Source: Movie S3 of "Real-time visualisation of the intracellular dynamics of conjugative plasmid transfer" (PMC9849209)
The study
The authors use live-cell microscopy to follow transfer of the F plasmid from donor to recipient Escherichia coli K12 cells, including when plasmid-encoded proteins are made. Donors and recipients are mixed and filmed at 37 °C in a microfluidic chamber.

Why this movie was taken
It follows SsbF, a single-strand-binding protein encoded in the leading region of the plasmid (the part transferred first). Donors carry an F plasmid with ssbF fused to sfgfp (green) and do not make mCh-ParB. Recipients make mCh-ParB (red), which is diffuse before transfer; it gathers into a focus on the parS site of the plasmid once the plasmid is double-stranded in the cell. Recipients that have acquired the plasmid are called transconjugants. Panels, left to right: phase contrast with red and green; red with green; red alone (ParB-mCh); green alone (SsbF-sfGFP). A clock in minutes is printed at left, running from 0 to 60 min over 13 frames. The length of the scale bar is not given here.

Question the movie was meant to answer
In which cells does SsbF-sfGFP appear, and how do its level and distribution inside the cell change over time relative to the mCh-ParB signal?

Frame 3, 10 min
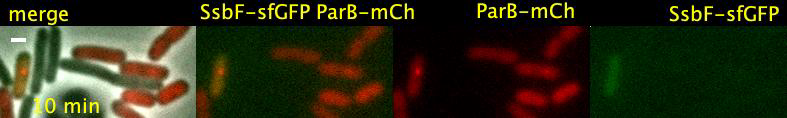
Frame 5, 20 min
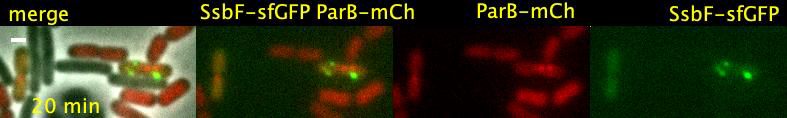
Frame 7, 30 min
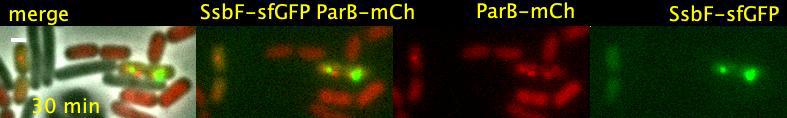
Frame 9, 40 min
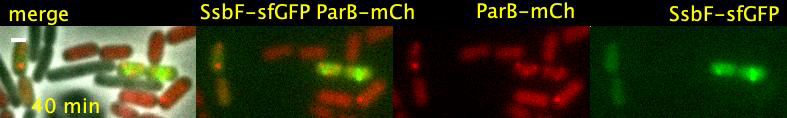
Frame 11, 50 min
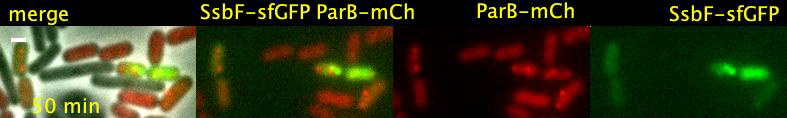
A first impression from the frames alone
Nearly the whole diffuse SsbF pool collapses into one compact focus and is released within about one frame on each side. Seen: SsbF-sfGFP is diffuse at 30 min, almost all in one small, slightly elongated focus at 35 min with a nearly empty cytoplasm, and diffuse again at 40 min. The mCh-ParB signal shows two foci flanking, not overlapping, the SsbF focus at 35 min. Known: SSB proteins bind single-stranded DNA stoichiometrically, so a long single strand can absorb much protein. Inference: a single-strand sink appeared and was converted to duplex within minutes, either a second entering strand or a replication intermediate. Emptying of the cytoplasm suggests binding capacity exceeded the pool. The background mentions no such reversible capture, and it seems not to depend on a high SsbF level, because this is a dim cell.

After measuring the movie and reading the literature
A plasmid protein briefly collapses into one spot
In one bacterium that had received a plasmid about 35-40 minutes earlier, most of the evenly spread plasmid-made DNA-binding protein gathered into one spot for a single 5-minute frame and then spread out again, probably because another single-stranded copy of the plasmid had briefly been present.

First, what is missing: no host Ssb or single-strand label, no faster sampling, no blocked second transfer. The cause is therefore inferred, and the full event was counted in one cell of one field.

When the F plasmid enters a new cell as a single strand, its leading genes are expressed at once, including ssbF, whose product binds single-stranded DNA. In the upper daughter of the left transconjugant, an evenly spread SsbF pool gathered into one spot at 35 min and was spread out again at 40 min.

That is real. Green skewness is 2.40 at 35 min and never above 0.01 in the cell's other frames. The spot holds about 57% of the green and the rest of the cytoplasm falls by 63%. No pixel is saturated, and the sister cell in the same frame is unchanged. The cytoplasm is depleted, not empty, and the apparent lean towards the donors is no larger than the red-green offset already present. Movie S1 shows the same event, but it is the same cell.

Total green barely changes on capture (+3% by mask, -10% by box) and then rises by 42-48% over 30 min, while the sister without a plasmid focus does not rise. Movie S1 puts the first plasmid signal 35-40 min before the collapse, when mean SsbF production in the authors' 110 cells has ended (Fig. S5a). Together with gain of ParB peaks from one to three, this favours a second incoming strand, about 60%.

Two candidate cells do not strengthen it. The lower right cell forms a focus at 55 min with mild depletion, but its green climbs steadily throughout; the sharp jump I first reported came from a mask that cut off the focus. The left daughter of the bright pair concentrates its pool at 55 min without a later rise. Plasmid replication, the authors' reading of SsbF foci (Fig. S7), stays at about 30%, since a second ParB peak appears in the collapse frame.

The authors already show that entering strands draw in most host Ssb for about 3 min and that 40% of transconjugants receive more than one strand. Capture of SsbF by such a strand is what one would expect. What remains is one unreported case: SsbF left over from the first transfer captured late, with a possible second pulse of expression. Sorting the authors' SsbF time courses by whether such a collapse occurs, then adding labelled host Ssb, would test it.

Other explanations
1. Replication or duplication intermediate, the paper's own reading of SsbF foci: about 30%. For: ParB peaks go from 1 to 2 in that very frame; 93% of transconjugants (n = 42) have SsbF foci at first duplication and 55.6% (n = 34) at second. Against: it would not by itself be expected to raise SsbF in 1 cell but not its sister (inference), and duplication foci in the bright cell leave much SsbF outside them.
2. Other ssDNA (repair, failed conversion): about 5%. Not tested.
3. Aggregation without ssDNA: about 3%. The cell stays diffuse later at higher level.
4. Imaging artefact: about 2%. Sister unchanged in the frame, no saturation, other rendering agrees.

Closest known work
PMC9849209 (source, opened): host Ssb is massively and briefly recruited to entering F ssDNA, 40% of transconjugants receive further strands, SsbF foci accompany duplication. What is left: SsbF itself, left over from an earlier transfer, captured into one focus in an established transconjugant, with a later rise in its level, in 1 cell.
PMC10085688 (opened, passages): Ssb-YFP focus followed by ParB focus for pESBL. Same kind of event with host Ssb; no plasmid SSB in the passages.
PMC8406263 (opened, passages): pED208 SSB translocation and SOS suppression; no SSB localisation in the passages.
PMC11137577 (abstract only): PrgE, an unusual plasmid SSB.

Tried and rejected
- Exposure, focus, splice, saturation: rejected.
- Movie S1 as a replicate: rejected, same cell. Template correlations are modest (0.50-0.60); the 35-min offset is best for main frames 15, 35, 45 and 60 min and second for 0 min.
- Donor-facing focus: dropped for channel offset.
- Lower right cell as a second pulse: my first report gave a 57% rise in one frame; the mask cut off the focus. Corrected with the focus included it is 24,617 to 30,899 (mask, +26%) or 27,759 to 33,693 (box, +21%), continuous with earlier production. Its ParB peaks are 3, 2, 3 at 50, 55, 60 min and threshold-dependent (2-3 peaks are also called at 30-35 min before any visible focus), so they are not used.
- Merged segmentation of right-hand cells in a check: not used.
- Literature searches: nothing reporting the SsbF collapse or a late pulse.

